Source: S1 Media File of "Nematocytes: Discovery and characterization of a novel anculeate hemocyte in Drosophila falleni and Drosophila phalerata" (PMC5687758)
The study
The authors examine hemocytes (blood cells) in the hemolymph of late third-instar larvae of non-model Drosophila, mainly the mushroom specialists D. falleni and D. phalerata. By shape they distinguish plasmatocytes (small, round), type-I nematocytes (large cell body with long projections) and type-II nematocytes (long, narrow cells, usually with a central bulge from which thin spindles extend).

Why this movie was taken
It is part of the functional description of type-II nematocytes, the cells of interest here. Live cells, outside the animal, are kept in PBS on a poly-L-lysine-coated coverslip and filmed by DIC with a 60x objective and automatic focus hold. There is one grey panel, with no fluorescent marker, so nuclei are not labelled. No drug treatment is mentioned. Which of the two species is shown is not stated. Images were taken every 2 min and are played at one per second, so many file frames are repeats. No clock or scale bar is visible in the frames checked.

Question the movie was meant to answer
What, if anything, happens over time to the shape and position of type-II nematocytes, and to their relation to neighbouring cells?

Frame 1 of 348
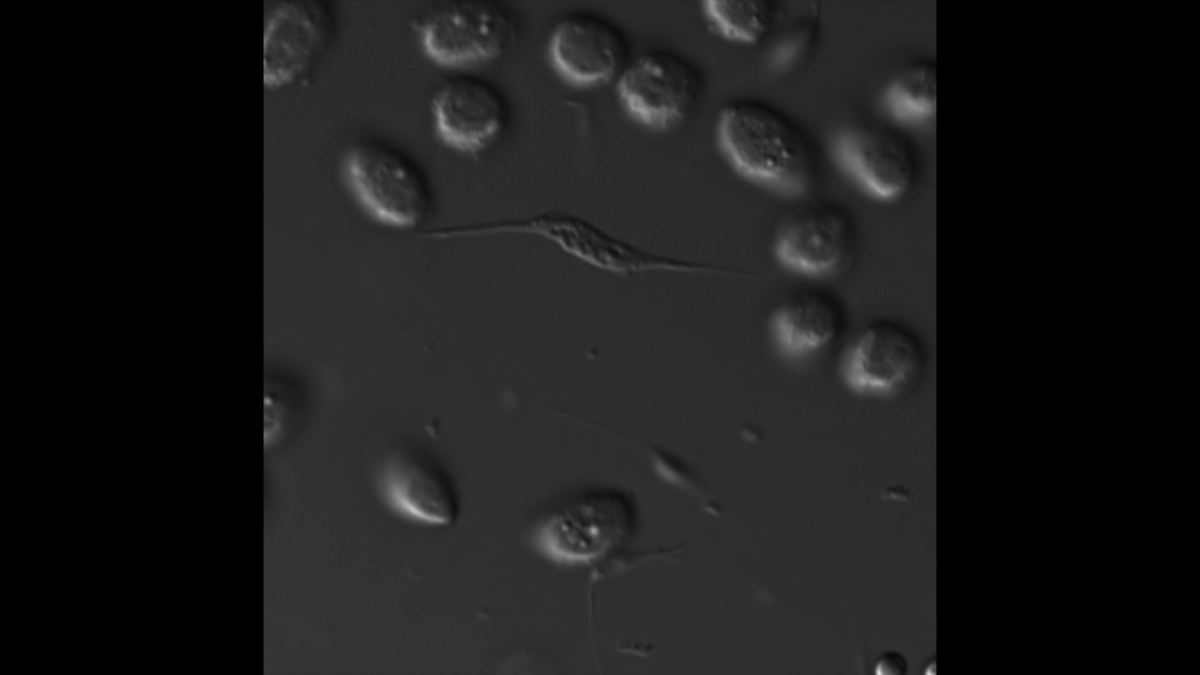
These are living blood cells from a fly larva. In the animal they drift in hemolymph or rest on tissues; here they have settled on poly-L-lysine, a charged surface that holds cells without a specific signal. In *D. melanogaster*, round hemocytes like most of these are plasmatocytes, phagocytes that use actin to spread and engulf. Several here are still rounded or oval and stand high off the glass, with granules or vesicles inside and short ruffles at some edges, so they have attached but spread little.

The thread-like cells are built differently. The largest has a granular, flattened body drawn into two tapering processes, one ending beside an oval hemocyte and the other near a round one; its sizeable body leaves type I or type II open. The small spindle below it, a slim bulge with hair-thin extensions, fits type II better, and a branched, thready cell lies against a vesicle-filled hemocyte. Such long processes probably need a microtubule or actin core, but nothing here labels either.

The movie asks whether these shapes are fixed or actively remodelled, and whether thread-like cells move or engage their neighbours. One frame shows proximity only, not binding or signalling, and cells could simply have landed together.

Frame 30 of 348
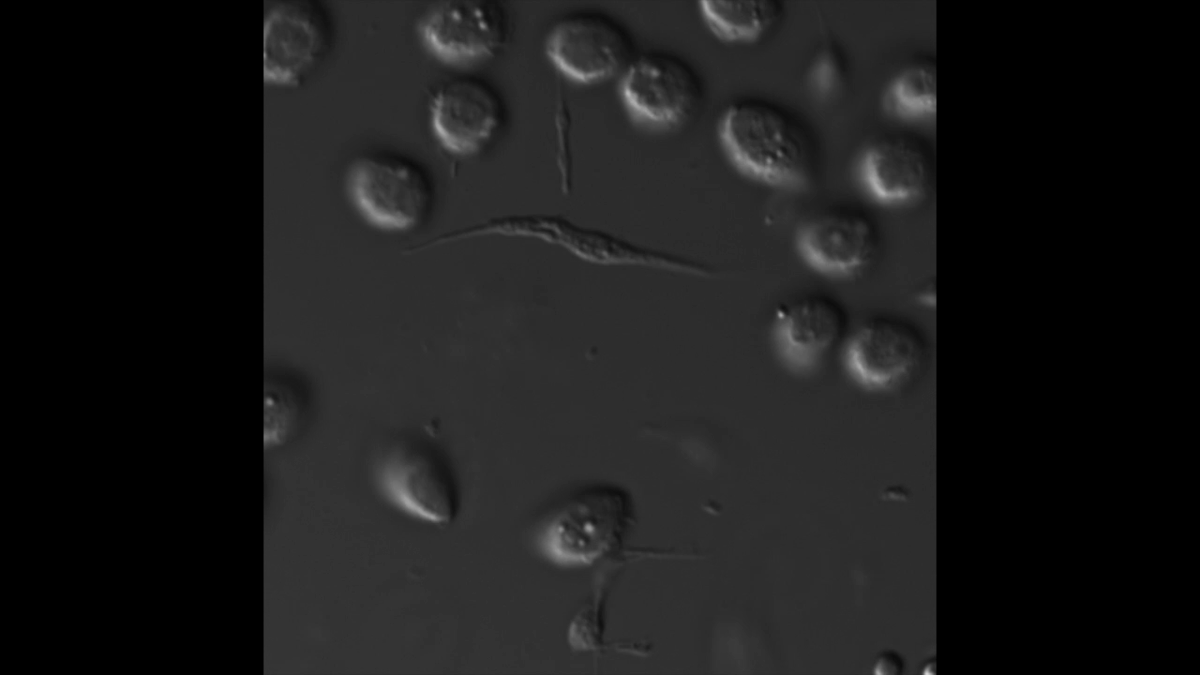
The thread-like cells are remodelling and repositioning quickly, while most plasmatocytes stay roughly in place. The large nematocyte has slimmed its granular body by spreading cytoplasm into the roots of both processes, most clearly the one facing the round cells, which is now a thick taper ending in a faint hair. That hair has drawn back slightly from the round cells, while the opposite process has lengthened and bends past the oval hemocyte it had ended beside. Neither proximity therefore looks like a lasting attachment. Extension at one end with retraction at the other suggests cytoskeleton-driven shape change and shifting adhesion, though passive drift of weakly held ends could contribute.

A slender type-II-like cell now lies sharply in focus below a round hemocyte, where only faint threads showed before, so it probably settled or shifted onto the glass. The small spindle has blurred, suggesting it lifted off. Near the vesicle-filled hemocyte the threads have rearranged, and a granular bulge now sits along the lower one; either cell contents moved along it or another cell arrived. Two oval hemocytes have rounded, so they too are adjusting shape, but more modestly.

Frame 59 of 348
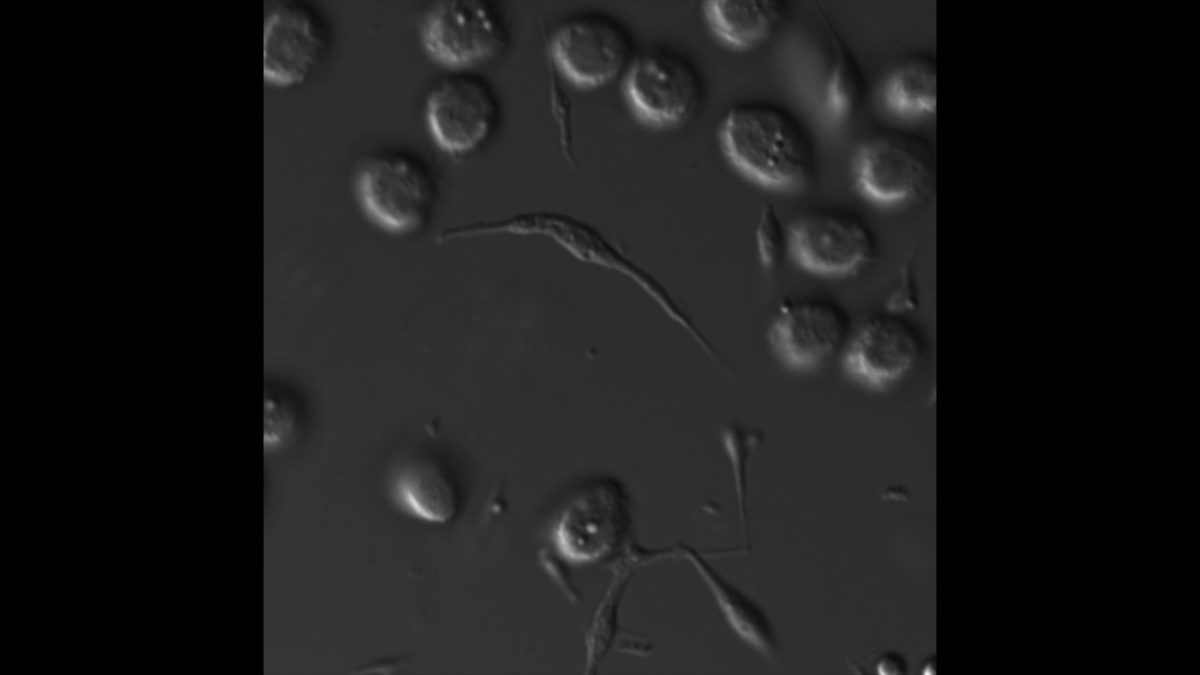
The type-II-like cells are both changing shape and gathering: several threads now converge at the edge of the vesicle-filled hemocyte, where they were sparse before. The granular bulge below it has drawn out into a spindle in line with its process. A second spindle runs into the sideways thread, and a third cell with a forked end trails its thread across that thread's tip. Because hazy cells hovered nearby earlier, settling from suspension probably supplied some newcomers. Crossing threads may be adhering or merely overlapping.

The large nematocyte kept its body nearly in place while one process swung round and lengthened and the opposite tip pulled in to a blunt end. This looks like a body anchored between weakly held, remodelling arms, perhaps through cytoskeletal extension and contraction. The slender cell slid along its own axis past the round hemocyte it had lain below, arguing against a fixed attachment. Most plasmatocytes held position, so bulk flow of the whole field is unlikely, though thin cells could still drift.

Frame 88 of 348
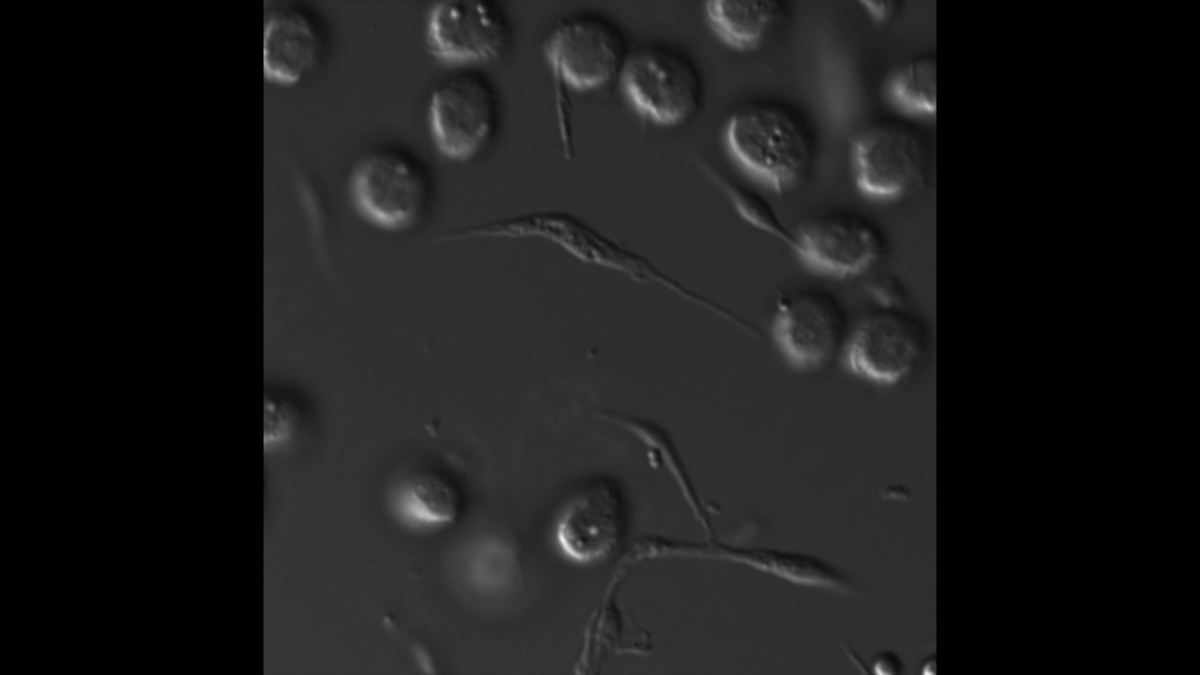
The type-II-like cells keep their cluster but rearrange within it, over what is probably a single 2-minute imaging step. The second spindle has swung into line with the sideways thread. The threads have just separated from the vesicle-filled hemocyte, so they hold to one another, or to the glass, better than to that cell. An arched cell with a pair of beads on its flank now ends partway along the shared thread; it is probably the fork-ended cell, bent and shifted, but it could be a newcomer.

The large nematocyte again holds its body still. One process has thinned and straightened, leaving a swelling where the granular cytoplasm ends, and its tip lies near a round hemocyte; the blunt end has become a fine point. Cytoplasm may be flowing back toward the body, or tension may be stretching the arms.

Beyond that arm, beside a different oval hemocyte from the one the nematocyte first lay against, the spindle that had just come into focus lies at a new angle with one end touching that cell, though a swap of cells is possible. Plasmatocytes barely move, while blurred cells still drift above.

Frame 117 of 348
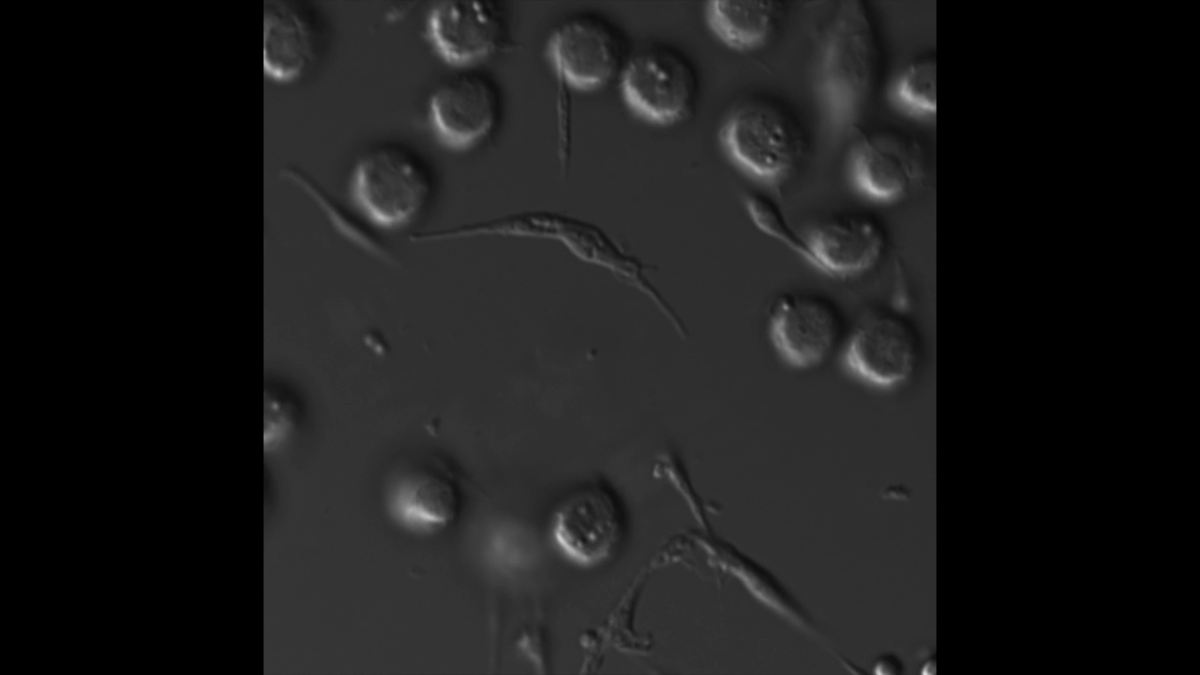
The type-II-like cells are pulling into new lines around a contact point that holds. The arched cell's far arm has shortened toward that point, while the spindle beyond has swung round until the two nearly align, with fine hairs along the overlap. Material may have slid past the junction as well as retracted. The junction hardly moved, so the cells could be gripping each other or the same spot on the glass. The lower thread has become thin and beaded, which could mean stretching, contents clumping or early damage in PBS.

The large nematocyte has reversed its arms around a steady body: the arm that had reached the round hemocyte is withdrawn and the opposite one is longer. This reversal fits active remodelling better than steady drift. By the oval hemocyte, the spindle's outer end has shortened into a compact bulge while its other end runs along that cell, so this contact has lasted at least one step. Another spindle has come down nearly into focus beside a plasmatocyte.

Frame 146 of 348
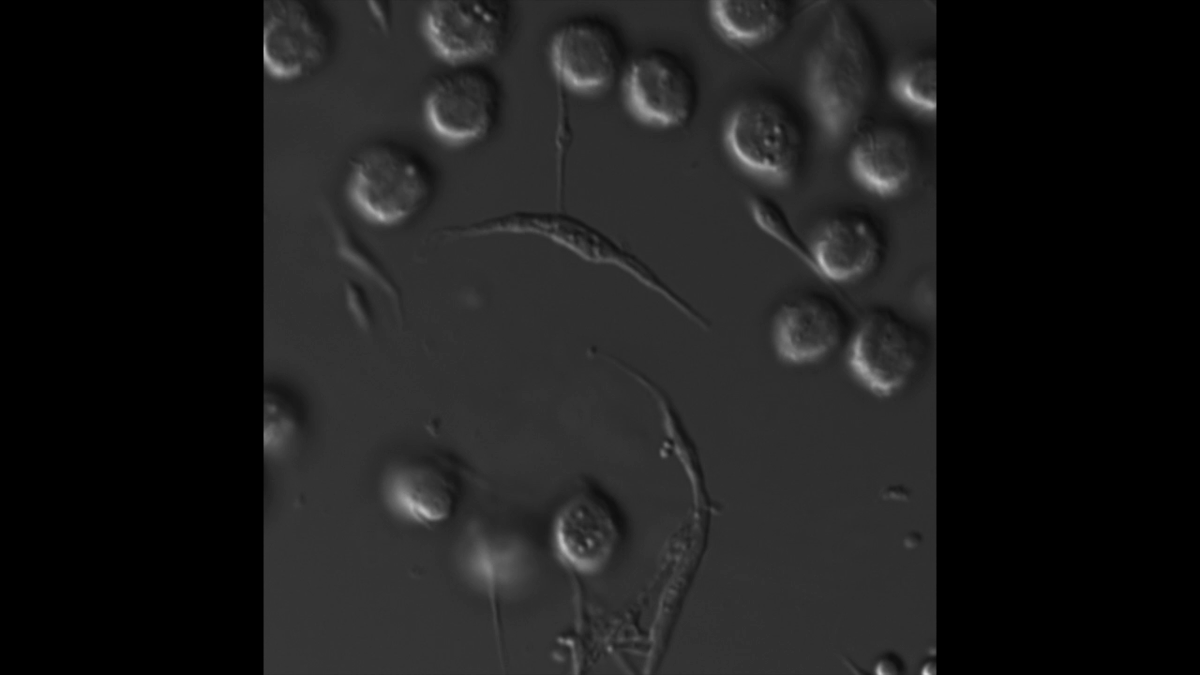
The type-II-like cells have hinged into a new alignment. The arched cell, still recognisable by the pair of beads on its flank, has extended its shortened arm again by more than a plasmatocyte's width, and its fine tip now ends at a particle that was already on the glass. The arm angled away from the cluster is gone; a smooth strand and a granular one now run downward instead, so the whole reads as one long curved cell. The strands still meet near the old junction, beside a second particle fixed to the glass. Probably the outer spindle pivoted about this spot while the arched cell lengthened, but cell boundaries are unclear and a swap is possible.

The slender cell below the upper plasmatocyte has stretched until its tip meets the large nematocyte, its contents gathered into a small bulge between hair-thin arms. Cytoplasm may have redistributed as the arms extended. The large nematocyte has reversed again: the arm that had just lengthened is withdrawing to a faint, ragged end, and the one that had withdrawn is extending, smoothing away its side spikes while the body stays put.

The spindle beside the oval hemocyte keeps that contact, its process now straighter and extending past it toward the next plasmatocyte, as the hemocyte rounds up.

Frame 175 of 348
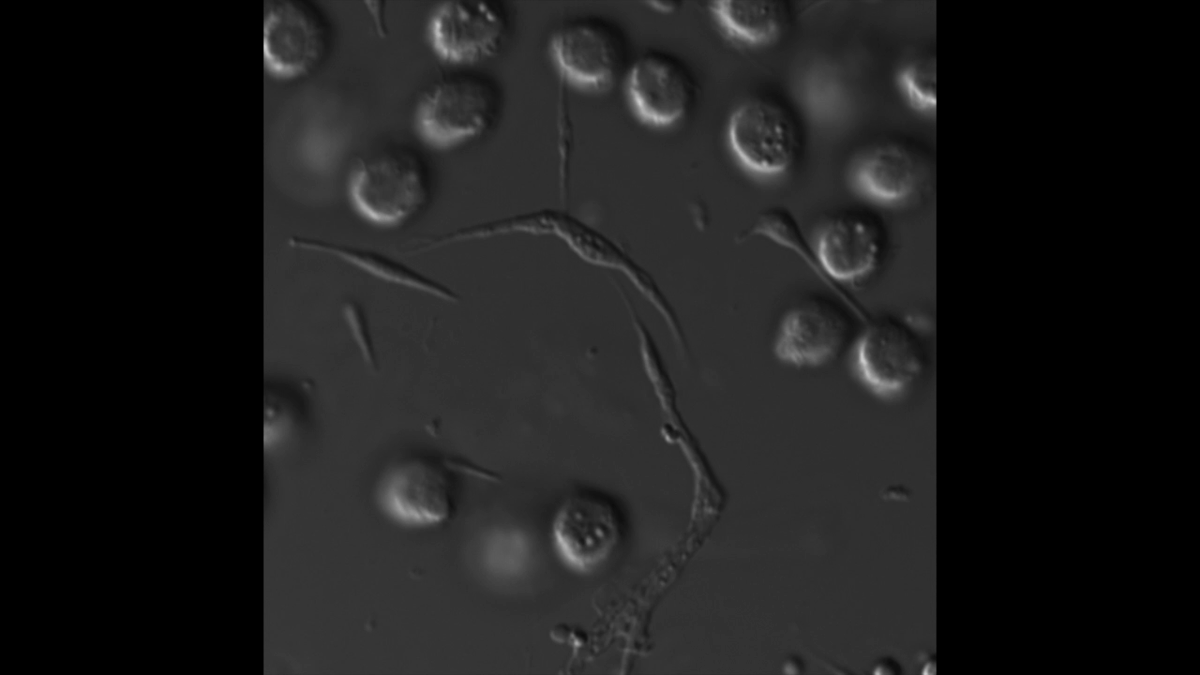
The long curved type-II-like cell has rebuilt its arms in about one 2-minute step. Its upper process has let go of the particle its tip had reached, swung off its former line and now ends beside the large nematocyte, while a granular swelling has appeared further along it. The bead pair on its flank has hardly moved, which favours extension and pivoting of the arm over sliding of the whole cell. Lower down, the strand has bent sharply around the other particle on the glass, which it already lay against. That particle probably acts as a snag, with tension on both sides, though overlapping cells could look the same. The vesicle-filled hemocyte has lost its trailing thread.

The slender cell's tip still meets the large nematocyte, whose body now angles at that junction. This favours a mechanical link, but doesn't prove one. The nematocyte's arms keep bending and tapering around the steady body.

The spindle by the oval hemocyte has sprouted a short outer process, and its long one now clearly reaches the next plasmatocyte. Another spindle has straightened into focus, probably settling, while the large hazy spindle-shaped cell has lifted away or been replaced. Most plasmatocytes only adjust their edges.

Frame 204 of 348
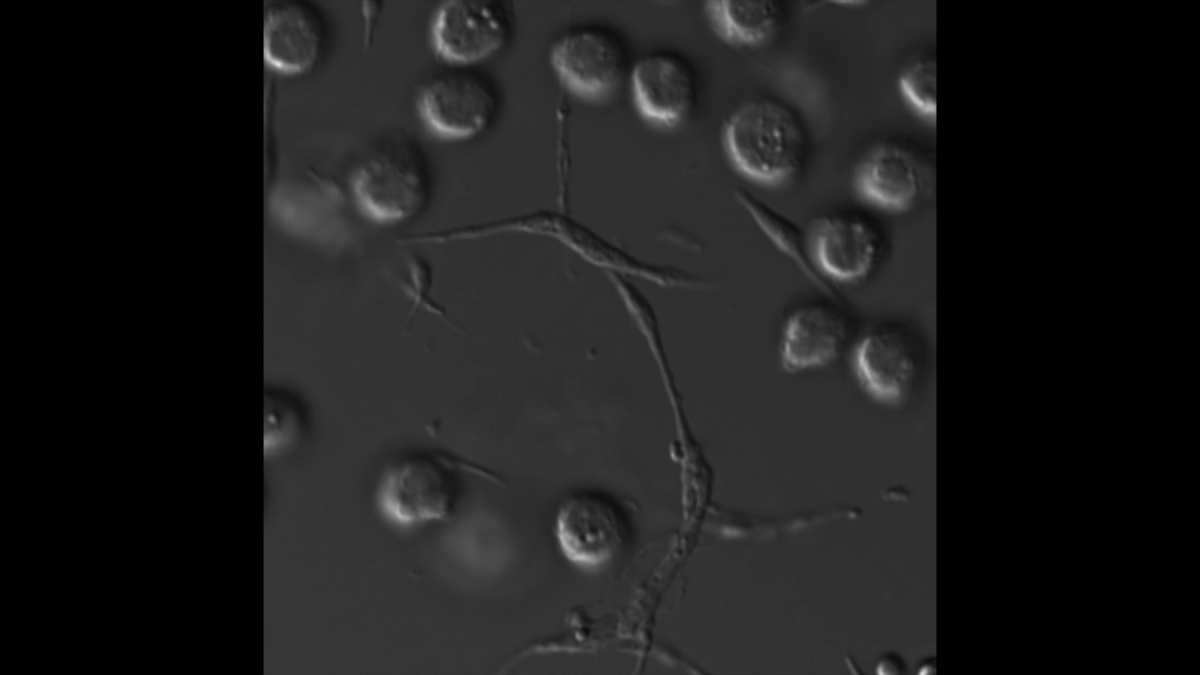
The large nematocyte and its two thread-like neighbours remain joined end to side while their free arms move, again probably within one 2-minute step. The nematocyte's lower arm swings outward, but its body hardly shifts and both neighbours' tips still meet it. Contacts that survive such a swing support weak adhesion without proving it. The curved cell's upper bulge lies nearer the nematocyte and its sharp bend has relaxed, as if tension had eased and cytoplasm had moved along the process, though it still passes the particle on the glass.

From that former bend, a beaded strand now runs sideways to a terminal knob; it could be a new branch or a newly settled cell, as could the threads crossing farther down.

The spindle beside the oval hemocyte has slimmed and extended its outer arm, while its long arm no longer clearly reaches the next plasmatocyte, so that contact was reversible. Below the left plasmatocyte, the long spindle has gone and two small spindles now cross, suggesting detachment and exchange with suspended cells. Plasmatocytes mostly hold position.

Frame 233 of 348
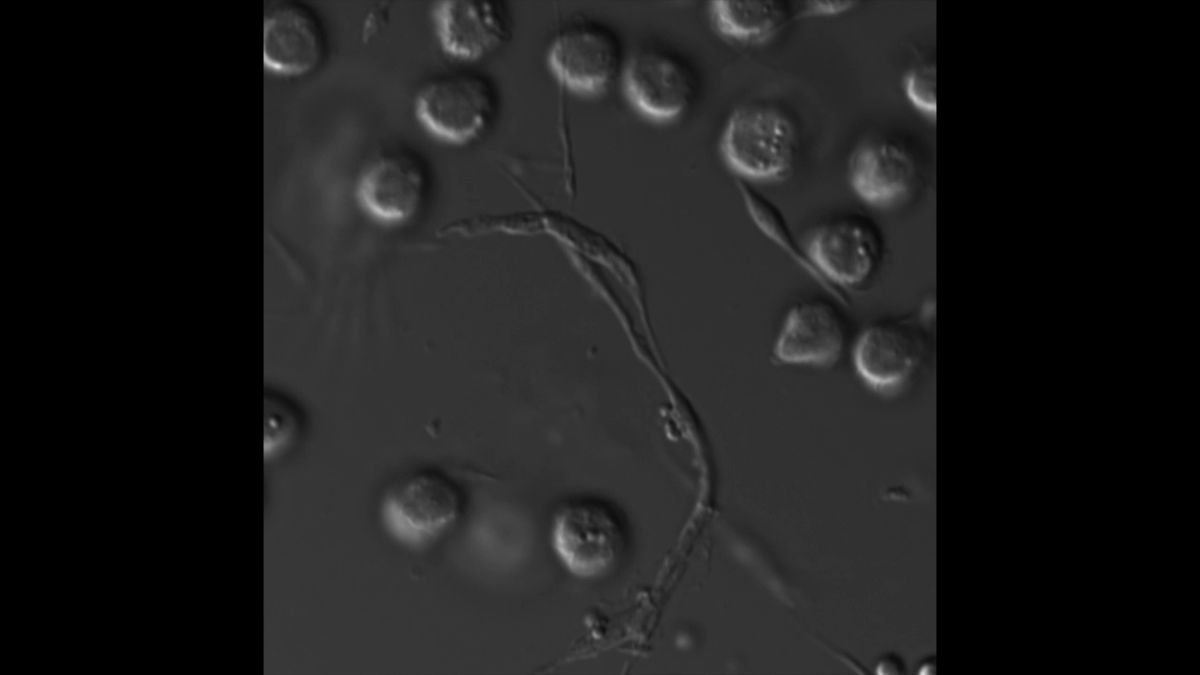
The large nematocyte and the long curved cell have gone from an end-to-side junction to lying side by side, again probably within one 2-minute step. The nematocyte's free arm has swung down to join the curved cell partway along, leaving a narrow gap between them. A thin thread now projects beyond the nematocyte's far side, probably the curved cell's tip growing on past it, since the beads on that cell's flank shift far less than the tip advances; it could still be another cell. Adhesive zippering could draw such processes together, but simple bending and overlap could too.

The opposite arm has shortened into a thicker, granular, blunt end, as if cytoplasm were packed there during retraction. The slender cell has let go, or nearly so: its tip stops just short of the nematocyte, so that contact was reversible.

The sideways beaded strand is gone from its place and a blurred, angled spindle lies nearby, so it swung and lifted or was replaced. The crossed spindles have also left. By contrast, the spindle at the oval hemocyte keeps its contact, and plasmatocytes mostly stay put.

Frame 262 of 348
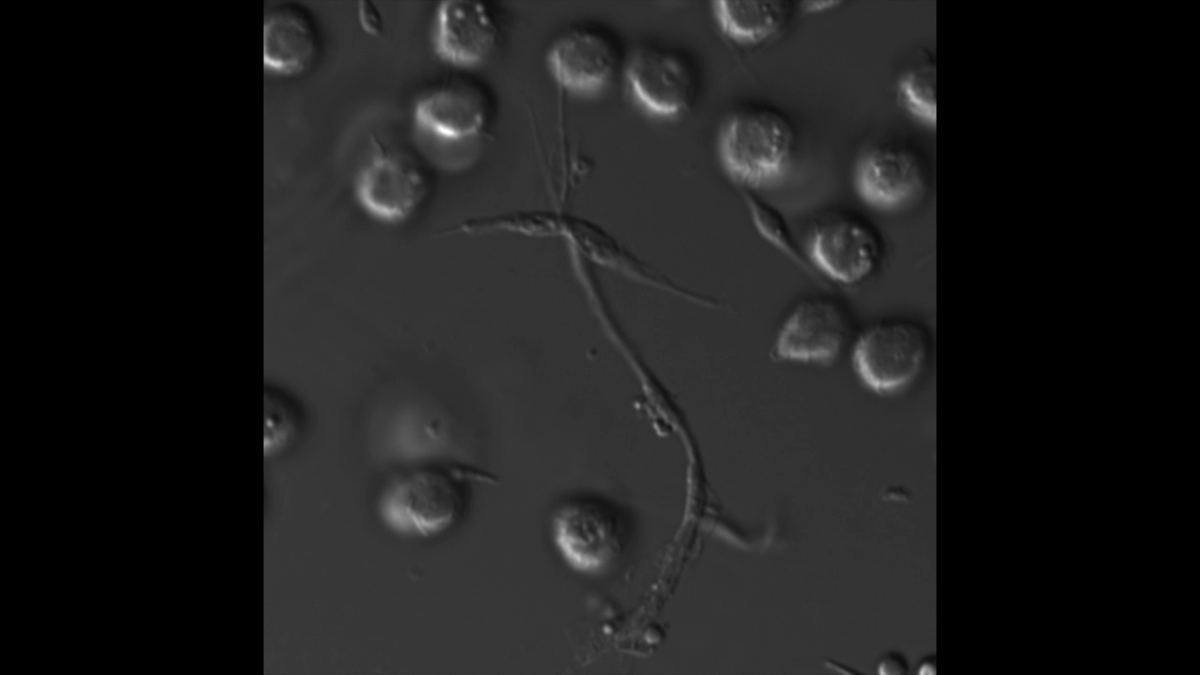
The large nematocyte has peeled its arm away from the curved cell, so side-by-side alignment was as reversible as end contact; this weakens the idea of stable zippering. The freed arm now points outward as a smooth taper. In the opposite arm the granular cytoplasm has pulled further back toward the body, leaving a fine thread that still reaches about as far as the old blunt end. Contents and tip can therefore move separately: the arm's filling retreats while a thin membrane process stays out, perhaps because its tip is stuck to the glass. All this again fits one 2-minute step.

The body stays put, and the curved cell still crosses it there. The slender cell has reached back to the same spot, its small bulge less distinct, and a second fine thread, probably the curved cell's swung tip, rises beside it. Repeated meeting here suggests a sticky patch on membrane or glass, though chance overlap remains possible.

Lower down, the angled spindle is shorter and hooked beside the curved cell, and the threads trailing from the granular end have faded, through retraction or lifting. The spindle by the oval hemocyte has a more compact bulge and a fainter long arm, leaving its contact less certain. Plasmatocytes hold position, though a blurred round cell now appears to overlap one.

